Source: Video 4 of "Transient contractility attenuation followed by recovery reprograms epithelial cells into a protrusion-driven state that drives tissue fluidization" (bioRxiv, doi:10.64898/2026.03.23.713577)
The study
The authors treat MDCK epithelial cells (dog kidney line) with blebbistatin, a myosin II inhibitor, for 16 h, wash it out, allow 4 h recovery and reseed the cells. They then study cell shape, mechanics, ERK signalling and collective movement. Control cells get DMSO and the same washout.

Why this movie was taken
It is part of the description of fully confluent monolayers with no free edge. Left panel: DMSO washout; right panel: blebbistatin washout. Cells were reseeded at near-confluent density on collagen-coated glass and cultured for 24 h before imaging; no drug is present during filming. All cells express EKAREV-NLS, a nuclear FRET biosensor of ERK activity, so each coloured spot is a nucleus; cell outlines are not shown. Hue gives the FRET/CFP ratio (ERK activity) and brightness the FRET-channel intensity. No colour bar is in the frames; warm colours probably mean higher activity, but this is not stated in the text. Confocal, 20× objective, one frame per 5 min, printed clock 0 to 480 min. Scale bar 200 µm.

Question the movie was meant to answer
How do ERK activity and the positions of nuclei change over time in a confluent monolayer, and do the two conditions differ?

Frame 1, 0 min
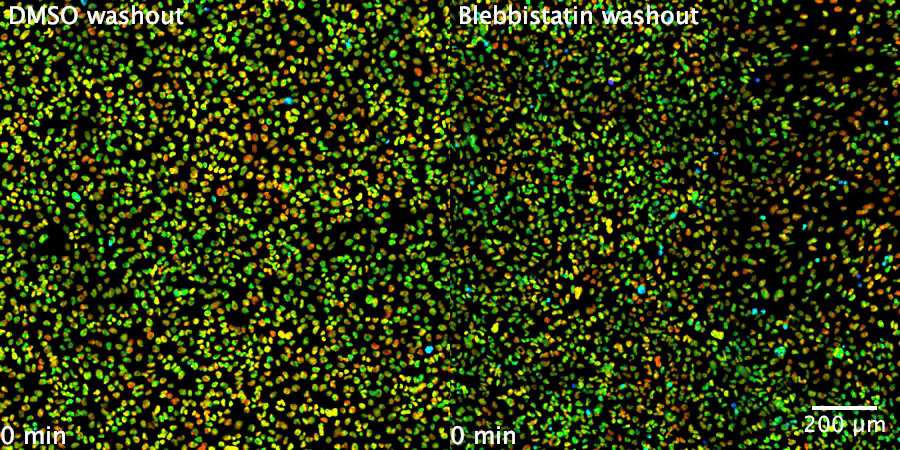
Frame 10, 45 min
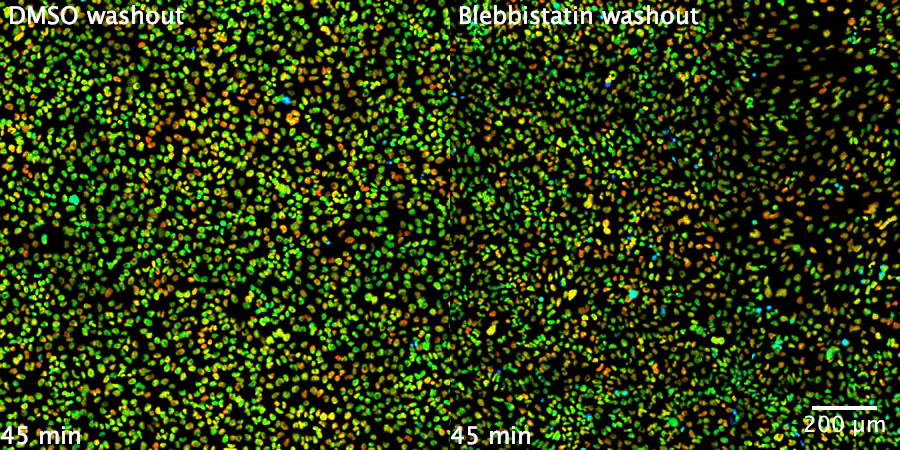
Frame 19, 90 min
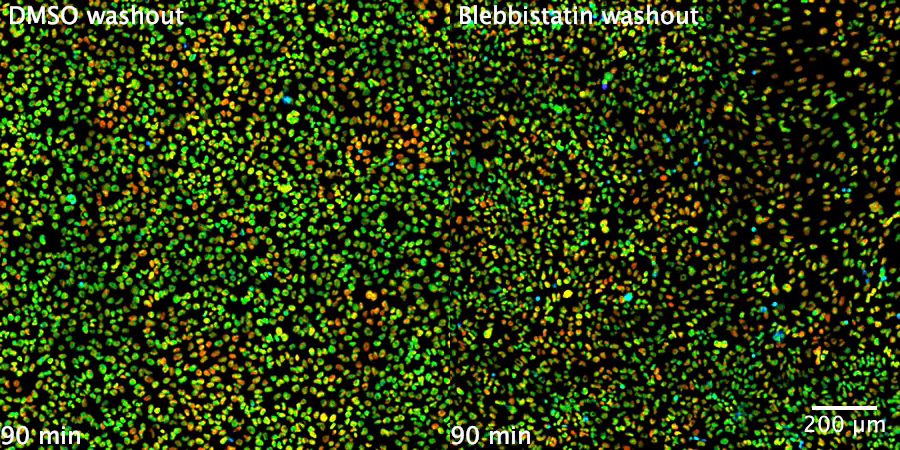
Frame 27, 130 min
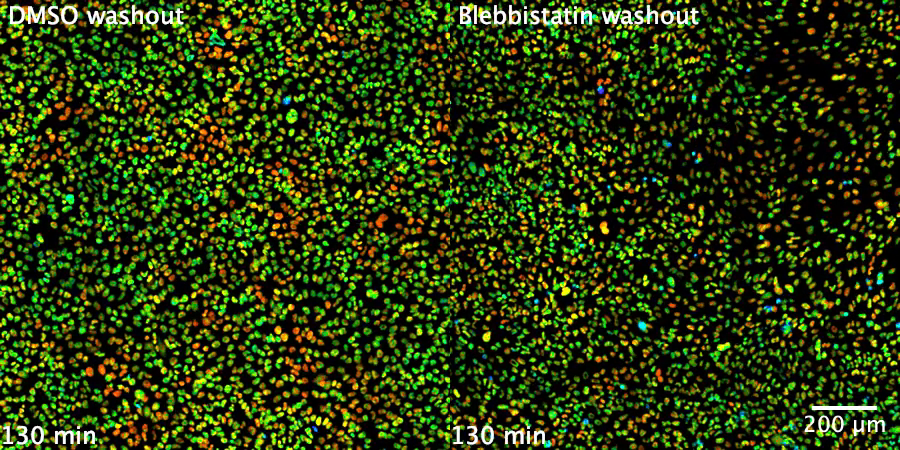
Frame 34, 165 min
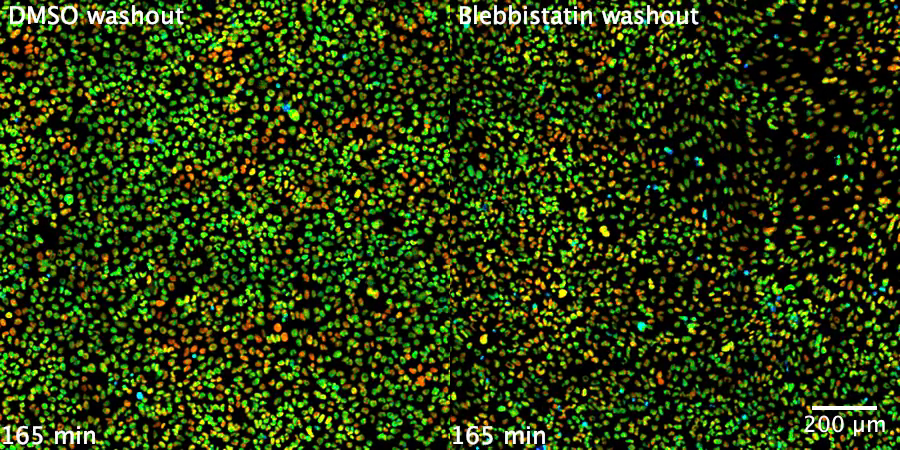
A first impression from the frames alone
ERK coordination and collective movement come apart: the sheet with spreading ERK patches stays put, and the sheet with dispersed ERK flows. In migrating MDCK sheets, ERK waves are known to guide movement. Here control cells pass ERK activity over about 200 µm (about 6 µm/min, 265-295 min), yet nuclei shift only about 40 µm net in 8 h. Treated cells travel roughly 150 µm net in coherent streams with almost no detectable outward ERK spread. Long-range ERK coordination therefore seems neither sufficient for flow in control nor clearly necessary for it after washout. My inference is that past myosin inhibition shifts the sheet to a mode where crawling polarity aligns mechanically, or that flow itself scrambles ERK relay by mixing neighbours. Smaller, dimmer treated nuclei make weak ERK coupling harder to detect.

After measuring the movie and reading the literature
Treated sheet flows; ERK still tracks its movement
In one film, cells once treated with a myosin blocker stream about four times farther than control cells, and their ERK signal, though weaker, is still partly shared between neighbours and still follows local stretching and speed, so ERK and movement do not come fully apart.

A control MDCK sheet and a sheet recovering from a myosin II inhibitor are filmed side by side, with no free edge. The first reader saw control cells share ERK in spreading patches but stay put, while treated cells stream with dispersed ERK, and concluded that ERK coordination and movement come apart.

What could not be tested comes first. No movie blocks travelling ERK waves while leaving mean ERK intact, there is no second copy of this film, and ERK could not be matched for density. Whether waves as such are needed for flow stays open.

The movement half is right in this film: nuclei end 39 µm from their start in control (n=327) and 146 µm in treated cells (n=353) after 8 h, and image correlation agrees. Treated cells are faster in 3 of 4 other confluent movies, one by eye; Video 7 is reversed.

The ERK half is partly right. Control spread at roughly 5-8 µm/min exists but is a tail of 1-3%, and patch travel of 200 µm is the upper tenth of 160 patches. Treated ERK fluctuations have half the variance, are briefer, and are less shared than in noise-matched control (0.24 against 0.34 at 35 µm). But they are not absent: the decay length over the whole film is about 30 µm in both, though noisy between thirds (18-43 µm), and a delayed long-range signal is present in both.

The inference of separation is not supported. Local ERK and speed correlate 0.24 in control and 0.23 in treated cells. In both, ERK rises some 15-20 min after expansion and precedes contraction; the stretch link has the same sign in 6 of 6 other pre-drug panels, the contraction link in 5 of 6. The links look weaker after treatment here, but the stretch link is stronger in treated cells in all three inhibitor movies, so I do not claim weakening.

The paper holds the decisive test: MEK inhibition strongly slows treated cells (Fig 5D, N=3), the refutation the reader named, for ERK activity rather than waves. It also plots retained ERK-speed coupling (Fig S4A,B) and HGFR dependence (Fig 5I,J), which I saw in Video 5.

My inference, untested here, follows the paper: control runs pulses that largely cancel, treated cells a steadier ERK-fed protrusive mode. ERK-dependent flocking is known in keratinocytes (PMC12866692). What may be new is small: the stretch-to-ERK link disappears under HGFR inhibition only in treated cells and under EGFR inhibition only in control, one movie each, without intervals.

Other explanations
1) Full separation of ERK coordination from flow (first reader): against, coupling is measured in both panels and MEK inhibition slows treated cells. For: treated ERK sharing is weaker than noise-matched control and flow is greater. The narrow form, that travelling ERK waves are not needed for flow, is untested and stays open; the paper's uniform, sustained ERK after washout is consistent with it. About 15-20%.
2) Flow scrambles ERK relay by mixing neighbours: co-moving analysis does not restore full strength, so this is not excluded; but the paper's neighbour loss differs little (0.24 vs 0.18 at 120 min, Fig S4E). About 10%.
3) Noise from smaller, dimmer nuclei: explains part (lag-1 autocorrelation 0.27 vs 0.50) but noise-matched control still exceeds treated.
4) Density: 1,180 vs 1,490 cells/mm2 (Fig S4C); density-matched speed still differs (Fig 4E), so unlikely for motion; not tested for ERK.
5) Display effects (hue clipping, compression): can lower correlations, but would not give opposite signs before and after ERK.

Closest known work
Nearest: the source preprint itself (opened), which reports the flow, retained ERK-speed coupling and MEK dependence. Left as new: only the ERK-ERK and ERK-strain numbers.
PMC12866692 (passages read), nearest other paper: EGF-induced flocking in HaCaT sheets needs ERK1/2; MEK inhibitor blocks it. Same: ERK needed for confluent flocking. Differs: EGF, keratinocytes, no wave analysis in the passages read.
PMC8548211 (passages read): MDCK ERK waves depend on EGFR ligands; randomly directed waves far from leader cells. Differs: expanding sheets, no myosin washout.
PMC5379206 (passages read): HGF turns meandering MDCK paths persistent with lower intercellular tension. Differs: added HGF, expanding islands, neighbour correlation falls rather than rises.
PMC12377714, PMC7892579: search openings only.

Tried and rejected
Sampling the control ERK field at treated positions as noise match: values above 1 because neighbours copied one nucleus; replaced by adding noise to and thinning control. Peak lag by thirds: too noisy beyond 75 µm. Density as source of the slow treated component: weak (r -0.11 treated, -0.09 control). Equal ERK length as a strong claim: dropped, since thirds vary from 18 to 43 µm. Video 7: treated slower than control before drug, and treated speed rises after CK-666 (0.28 to 0.37 µm/min) while control falls (0.72 to 0.36), against Fig 5R; drift not removed, so unresolved and counted as a failure to repeat.

